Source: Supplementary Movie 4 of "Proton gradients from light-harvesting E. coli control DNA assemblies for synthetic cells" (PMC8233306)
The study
The authors build synthetic cell-like compartments (droplets and lipid vesicles), combine them with E. coli engineered to carry a light-driven proton pump, and test pH-responsive DNA parts in them.

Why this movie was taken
It is a chemical test of the DNA part, with pH changed through the oil rather than by bacteria; no E. coli are described in it. Confocal fluorescence time series of surfactant-stabilised water-in-oil droplets made by microfluidics. Each contains 1 μM fluorescent triplex-forming DNA (shown green), a strand designed to change its folding with pH, and 1.5 μM cholesterol-tagged DNA, a partner strand meant to sit at the droplet periphery. Green reports where the triplex-forming DNA is. Left panel, red arrow labelled "Base": the proton acceptor propylamine (1 vol% in HFE oil) is flushed in. A right panel, not visible in the first and last frames, probably shows flushing of the proton donor trifluoroacetic acid. Droplets in the matching figure were made at pH 5. Frame interval and scale bar length are not known.

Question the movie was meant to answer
Does the distribution of the triplex-forming DNA within droplets depend on base or acid supplied through the oil, and if so how?

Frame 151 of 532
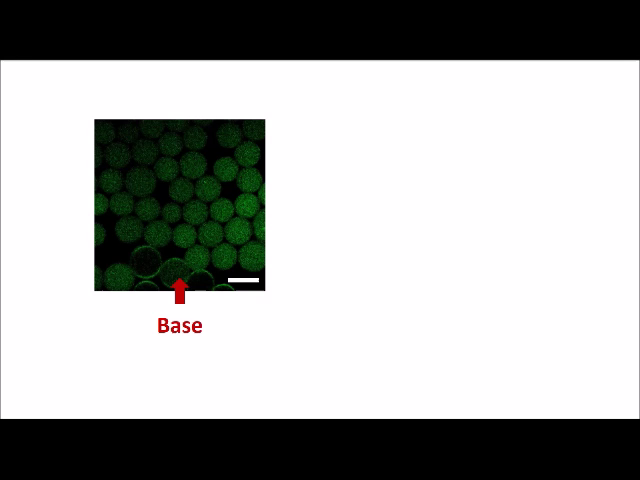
The system is a set of cell-sized water-in-oil droplets, with surfactant in place of a membrane and two DNA strands as its working parts. The cholesterol-tagged strand should anchor in the surfactant layer and act as a docking site. The fluorescent strand is a pH switch: in acid, triplex-forming DNA generally folds back on itself through Hoogsteen bonds, often needing protonated cytosines. As pH rises those bonds fail, and the freed stretch can probably pair with the anchored partner. Propylamine carried in the oil should enter the droplets and take up protons, so the experiment asks whether base alone can move DNA from lumen to periphery.

Most droplets still hold the triplex-forming DNA throughout the lumen, with no rim, as expected for folded, unattached strands if these too were made near pH 5. The switch has apparently already begun where base enters: several droplets there have a dark lumen bounded by a fluorescent rim, and one beside them keeps lumen signal along with a faint rim, perhaps caught partway. Filled neighbours close by suggest base arrives unevenly. A depleted lumen with a bright rim favours relocation over simple dye quenching, although this single frame cannot show those droplets changing.

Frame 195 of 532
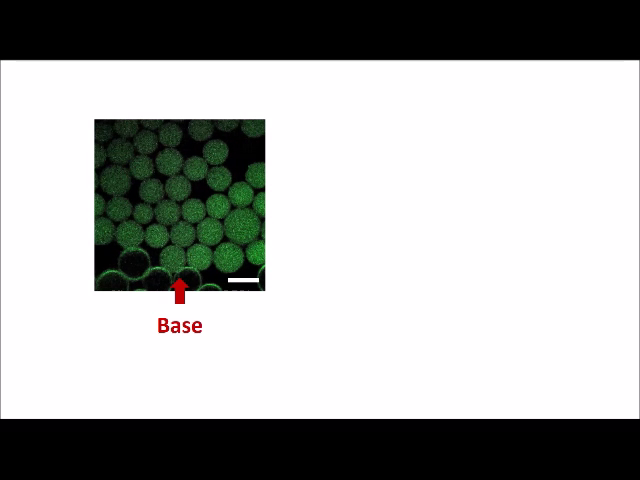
Base is pushing more droplets through the switch, and the partly converted droplet has apparently finished: it has lost its lumen signal and now has a dark interior inside a clear rim. Its filled neighbour farther along the same edge is briefly caught with a rim around a half-filled lumen, then empties too, allowing for some droplet drift. The image is a still until its last few frames, so the speed of relocation cannot be read. Lumen loss paired with rim gain in the same droplets strengthens the case for relocation over quenching.

Filled droplets directly beyond this zone still lack rims, so the front is sharp. Probably each droplet must absorb enough propylamine to cross the triplex's transition pH, after which most strands open and bind. The anchor strand is in excess, which fits the nearly empty lumens. Amine-driven, non-specific attraction of DNA to the surfactant layer remains possible. All droplets, near and far, look brighter in a single step when the still gives way to motion, so this is a change of display and says nothing about pH or DNA amount.

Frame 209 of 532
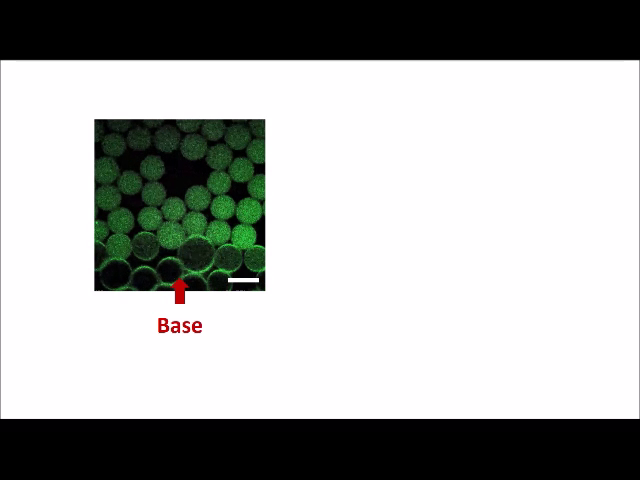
Base is now converting droplets one after another, and individual droplets can be followed through the switch. Three filled droplets bordering the already emptied ones first dim in the lumen as a rim appears, then end up dark inside. A smaller neighbour follows, and then the large droplet and several others along the front, which now hold a rim and a depleted lumen together. This reciprocal change within the same droplets is the best evidence so far that the triplex-forming DNA relocates rather than quenches.

Each conversion takes only a few frames, so the speed can now be compared with the advance of the front. The large droplet stays fully filled for many frames beside emptied neighbours, then loses about three quarters of its lumen signal in two. The partly filled lumens dim evenly from centre to edge, as expected if freed strands diffuse quickly to the periphery; the pace is then probably set by amine uptake and strand opening or pairing. The packed droplets also drift toward the base, which brings fresh ones into the exposed zone, so the front's advance is not pure diffusion of propylamine. Droplets farther away remain filled and rimless.

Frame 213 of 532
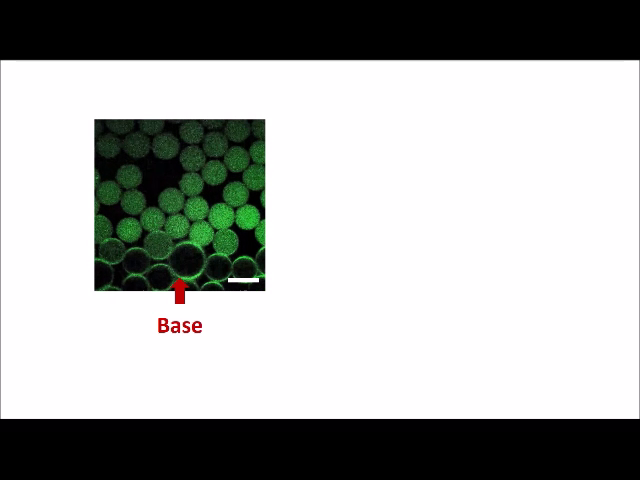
Base now carries the partly switched droplets to completion and starts the next row. The large droplet, its neighbours on one flank and the half-depleted droplet on the other all lose their remaining lumen DNA and keep a clear rim, mostly in one step midway through the interval, together with a shift of the packing. That step could reflect irregular flow or frame spacing, so it gives no reliable rate.

The large droplet's rim looks strong, but mostly where it presses against neighbours and two rims add together. On its free stretches it is only about 10 to 20% brighter than the rims of smaller neighbours. At equal DNA concentration a bigger droplet has more DNA per unit of surface, here about a third more, so the difference has the expected sign but is too small and rough to test relocation.

On one flank, a formerly filled droplet gains a rim as its lumen dims. The biggish droplet touching the large one dims substantially with only a weak rim, so early binding may be faint, or some dimming may come from dye or focus. Another along the front has just begun to dim and outline. Emptied droplets stay rimmed, so attachment persists while base is present.

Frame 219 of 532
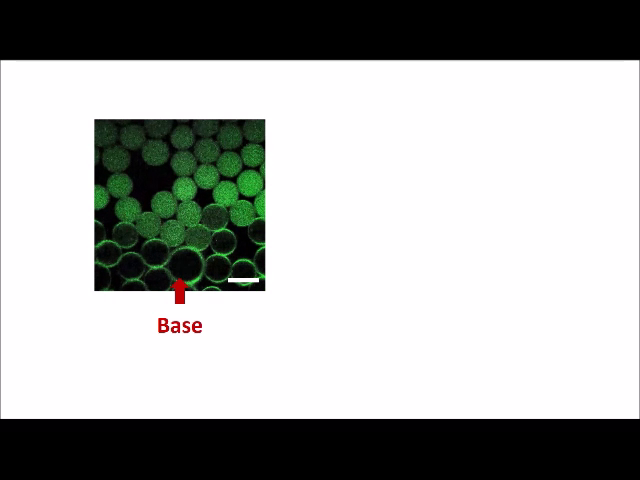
Base keeps driving droplets across the switch, and the advance now looks two-step: lumens brighten first, then empty as rims form. The filled droplet on one flank of the front reaches peak lumen brightness and then dims, while droplets behind it brighten with little net displacement, so illumination alone is an unlikely cause. Probably rising pH reaches them before it opens most triplexes, making the dye brighter or relieving quenching near the folded DNA. Brightness is therefore not a direct measure of DNA amount.

The biggish droplet beside the large one, which had dimmed with only a weak rim, empties to a clear outline, which favours late-strengthening binding over dye loss or focus. A neighbour on each side finishes too. In the next row, one droplet on each flank has largely emptied to a rim, and the droplet behind the large one is half-depleted. This droplet-by-droplet timing fits separate compartments, each titrated by the amine it absorbs. Droplets already emptied stay rimmed.

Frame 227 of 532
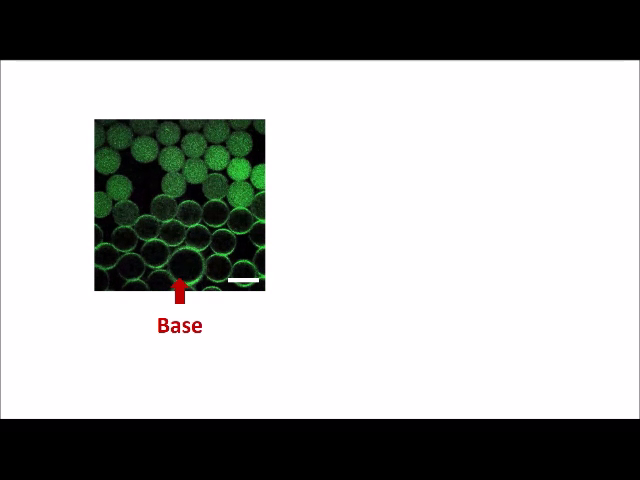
Base has now carried almost two more rows of droplets through the switch, and the front advances mainly by conversion in place, since the emptied droplets beneath it barely move. The half-depleted droplet behind the large one empties first. The filled cluster behind it then dims, gains outlines while still holding lumen DNA, and ends mostly dark inside clear rims. These intermediates again fit triplex strands opening and binding the anchored partner as each droplet's own pH rises.

The brightening phase stays ahead of the front across its whole width. On one flank a bright droplet empties to a rim, the next dims to a half-depleted lumen with only a faint rim, and one farther back becomes the new brightest. The central cluster behaves alike: its droplets brightened by roughly a third to four fifths and peaked shortly before this interval, and are now on the falling side. Droplets well behind the front still brighten where they sit. This supports a change in dye emission as pH rises, before relocation; its chemical cause is not shown. Emptied droplets keep their rims, consistent with stable attachment under base.

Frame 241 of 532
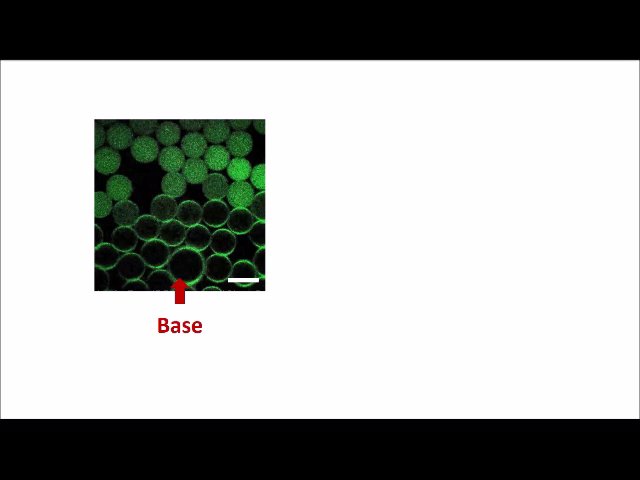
The droplets show no visible progress over this interval: the triplex-forming DNA stays where it was, on the rims of the converted droplets and throughout the lumens of those beyond the front. Even the partly depleted droplets at the boundary hold the same lumen signal, and the brightest filled droplets neither brighten further nor empty.

A real chemical pause would still show drift and fresh noise, but the droplets' positions and fine grain are unchanged, so this is a held image. It therefore does not show that propylamine delivery has stalled, that half-switched droplets have reached equilibrium, or that rim attachment is stable for longer. It leaves untouched the earlier comparison between the quick switch of each droplet and the slower advance of the front, because those steps played in near-regular succession; only their length in real time is unknown.

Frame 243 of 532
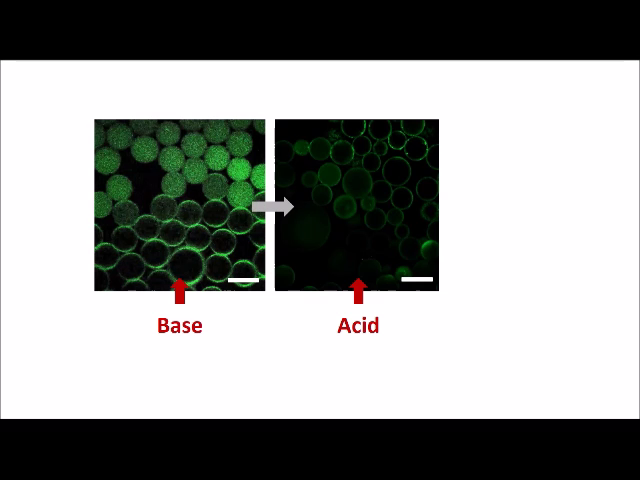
The experiment now turns to the reverse reaction: trifluoroacetic acid is supplied to droplets whose triplex-forming DNA is mostly already on the rim. Added protons should let the strand refold into its triplex, let go of the cholesterol-tagged partner and return to the lumen. The droplets farthest from the acid have dark lumens and clear, often spotty rims, the attached state. Several nearer ones hold lumen signal, some with a rim as well, and those closest to the inlet are very dim.

That gradient would fit release already under way, but nothing visibly changes within the acid field yet. The filled droplets may instead never have switched, or be cut near their caps. The dimness near the acid could be acid-weakened dye emission, less DNA or poor focus. The droplets vary more in size and are a different field, so the same droplets are not followed from base into acid. The base field is still held.

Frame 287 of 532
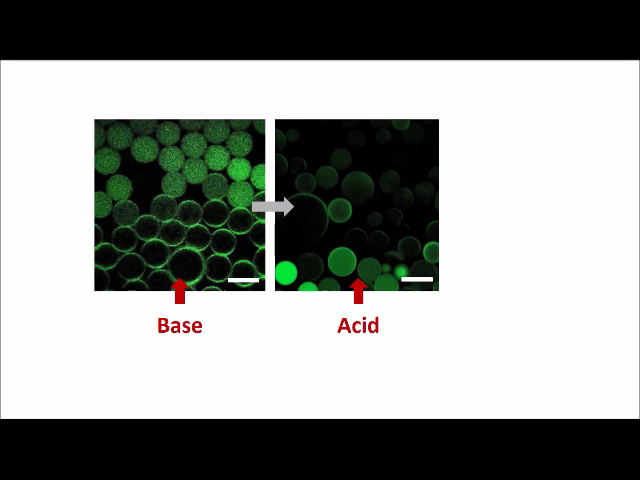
Acid now appears to reverse the switch, in two stages. First, triplex-forming DNA leaves the rims, starting with droplets nearer the inlet. Rims fade while lumens gain a weak glow, as expected if protons let the strands refold and release the anchored partner. One rimmed neighbour of the mid-field droplets fills brightly and later dims. The rimmed group farthest away holds out longest, then two of its droplets show lumen and rim signal together. Most of these then become dim discs or slip out of focus, so release there cannot be followed to completion. Acid can weaken emission of fluorescein-type dyes (PMC2823659), but the dye here is not named.

Second, droplets beside the inlet brighten evenly without moving or changing size: one goes from faint to nearly saturated, another rises more than tenfold. Moving all DNA from rim to lumen should raise the signal in one optical section only about 1.5-fold, so dye emission must rise as well, for a reason the movie does not show. Distant droplets dim meanwhile, so this is not overall gain.

The largest droplet runs the other way, from diffuse glow to dark lumen with a sharpening rim, probably because its optical section moved from cap toward equator. The base field is held.

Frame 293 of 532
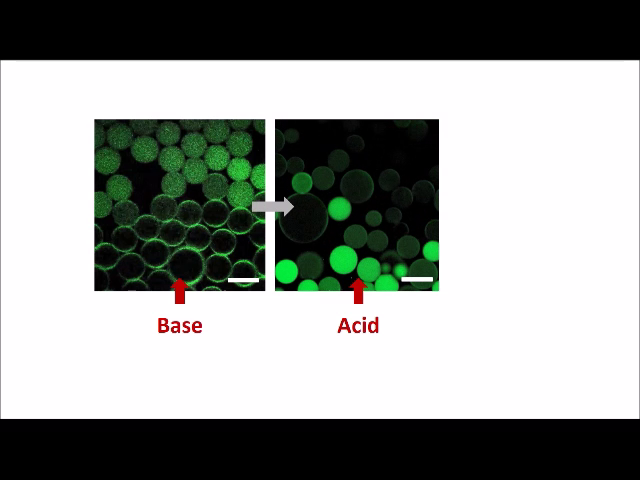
Acid is releasing triplex-forming DNA in droplets that can be followed almost in place. The droplet touching the largest one starts with rim and lumen signal together, then loses its distinct rim and becomes evenly bright. One at the far edge does the same, and two faintly outlined, dark droplets nearer the inlet become uniformly filled. This is the reverse of the base sequence, as expected if protons restore the triplex and free the strand from its anchor.

Several lumens brighten strongly while other droplets stay dim or fade, so a global gain change is unlikely. The two faint droplets gain about tenfold, far more than release alone could give, so dye emission also rises. It may be highest at intermediate pH, since lumens under base also brightened before emptying, but the droplets nearest the acid stay near saturation and show no later fall.

Response is uneven. The largest droplet loses the bright arc of its rim but keeps a thin outline that now runs all round, and its lumen shows only the first trace of glow. It may need more acid, since uptake per volume falls with size, but focus could also explain the change in its rim. The base field is still held.

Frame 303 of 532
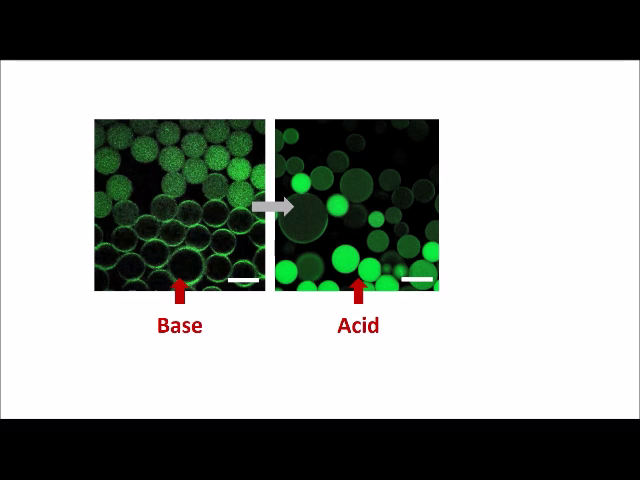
Acid release now reaches the droplets that lagged. The largest droplet's lumen goes from a trace to a faint, even glow while a thin rim remains, brighter along one arc, and the mid-sized one near it fills more clearly. Both are bigger than the droplets that filled first, so slow proton uptake by a large volume now looks more likely than focus alone. The largest droplet's mixed state probably means some strands have refolded and left the anchor while others stay paired.

The small droplet touching it becomes intensely bright, as does one beside the inlet, and droplets farther from the acid gain weak lumen signal. Since lumens brighten much more than rims can be seen to fade, release is probably combined with brighter dye emission; the brightest droplets are near saturation, so DNA amounts cannot be compared. One medium droplet disappears from its place, probably by moving rather than by chemistry. All visible change comes early, after which the picture is held, so the final state is where the recording stops and need not be an endpoint. The base field is still held.

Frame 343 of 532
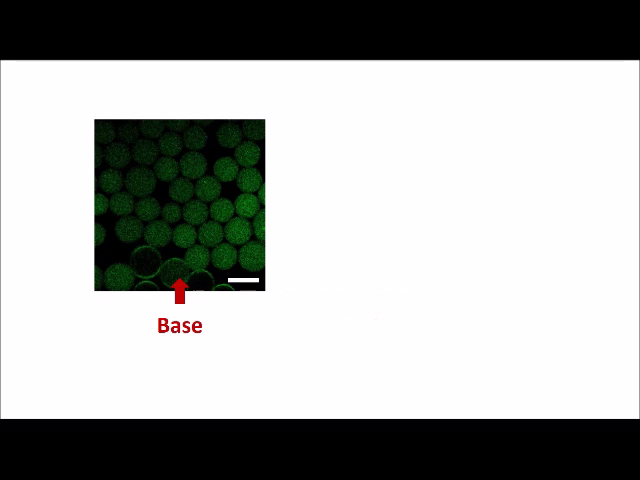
The droplets have not reversed their switch here. The movie has restarted its base sequence, because the field again shows the early state: triplex-forming DNA filling nearly all lumens, dark rimmed droplets only near the base inlet, and one partly filled, rimmed droplet among them, as in the first note. The return of filled droplets is therefore not acid release or detachment under base. The acid field has gone, so whether the largest droplet finishes releasing its DNA stays unknown.

This opening picture is darker overall than the moving sequence because it is a still displayed differently, so its dim lumens cannot be compared with those ahead of the advanced front and say nothing about dye emission. What it does show is the pattern: a filled, rimless droplet lies about as near the inlet side as the rimmed ones, so propylamine probably enters along uneven oil paths and each droplet switches according to its own dose.

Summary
Each droplet is a small compartment in which a pH-sensitive DNA strand moves between lumen and periphery. In acid, the strand is probably folded as a triplex and free in the lumen. As propylamine takes up protons, it should open and pair with the cholesterol-tagged partner.

At frame 151, triplex-forming DNA fills most lumens, and only droplets near the base inlet have dark lumens with rims. From frames 193 to 226, droplets convert one after another: lumens brighten, then dim evenly within a few frames as rims appear, and several rows have emptied by the end. Droplets beyond the front stay filled and rimless, so each probably switches according to its own amine dose. The base field is then held still.

From frames 261 to 299, a different field receives acid. Rims fade and lumens gain a weak glow, and then lumens brighten strongly, starting beside the inlet. The largest droplet lags and keeps a thin rim. By frame 343 the base sequence has restarted. Real elapsed time is unknown.

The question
Yes: the distribution depends on what the oil supplies. Base moves triplex-forming DNA from lumen to periphery, and acid appears to return it to the lumen.

The movie answers the base half clearly: frames 195 to 226 show lumen loss with rim gain in the same droplets. In three followed droplets the signal summed over the optical section falls to about 55% of its value when filled. Moving everything to the rim should leave about two thirds, so relocation can account for most of the change. It answers the acid half partly. Frames 287 to 299 show rimmed droplets filling nearly in place, but emission rises far more than release alone allows, focus shifts, and no droplet is followed from base into acid.

The movie does not measure pH, rates or triplex folding, and shows no control without the anchor strand, so the mechanism remains inferred. In another movie of this study, droplets with light-driven bacteria and a different dye also form rims, which makes an effect of the amine or the dye alone less likely.

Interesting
1. Lumens brighten before emptying, across the whole front: followed central droplets rise by roughly a third to four fifths and peak at frames 215 to 217. Rising pH may increase dye emission before strands bind, as it does for fluorescein-type dyes (PMC2823659); the dye here is not named. Sure of the pattern, less of the cause. Test with a pH-insensitive dye and a non-switching strand.

2. Under acid, some droplets dim as rims fade and others later brighten tenfold or more without moving (frames 270 to 299), although releasing DNA from rim to lumen should add only about half. A simple rise of emission with pH does not explain this; emission highest at intermediate pH might. Sure of the size of the rise, unsure of the cause. Test by calibrating the labelled strand, free and anchored, at known pH.

3. Under acid, the largest droplet lags its smaller neighbours and keeps a thin rim while its lumen begins to glow (frames 293 to 299). Lower surface-to-volume ratio may slow proton uptake, or some strands may stay paired. Tentative, from one droplet whose focus changed earlier. Test with sorted droplet sizes, uniform acid delivery and z-stacks, following the same droplets through base and acid.

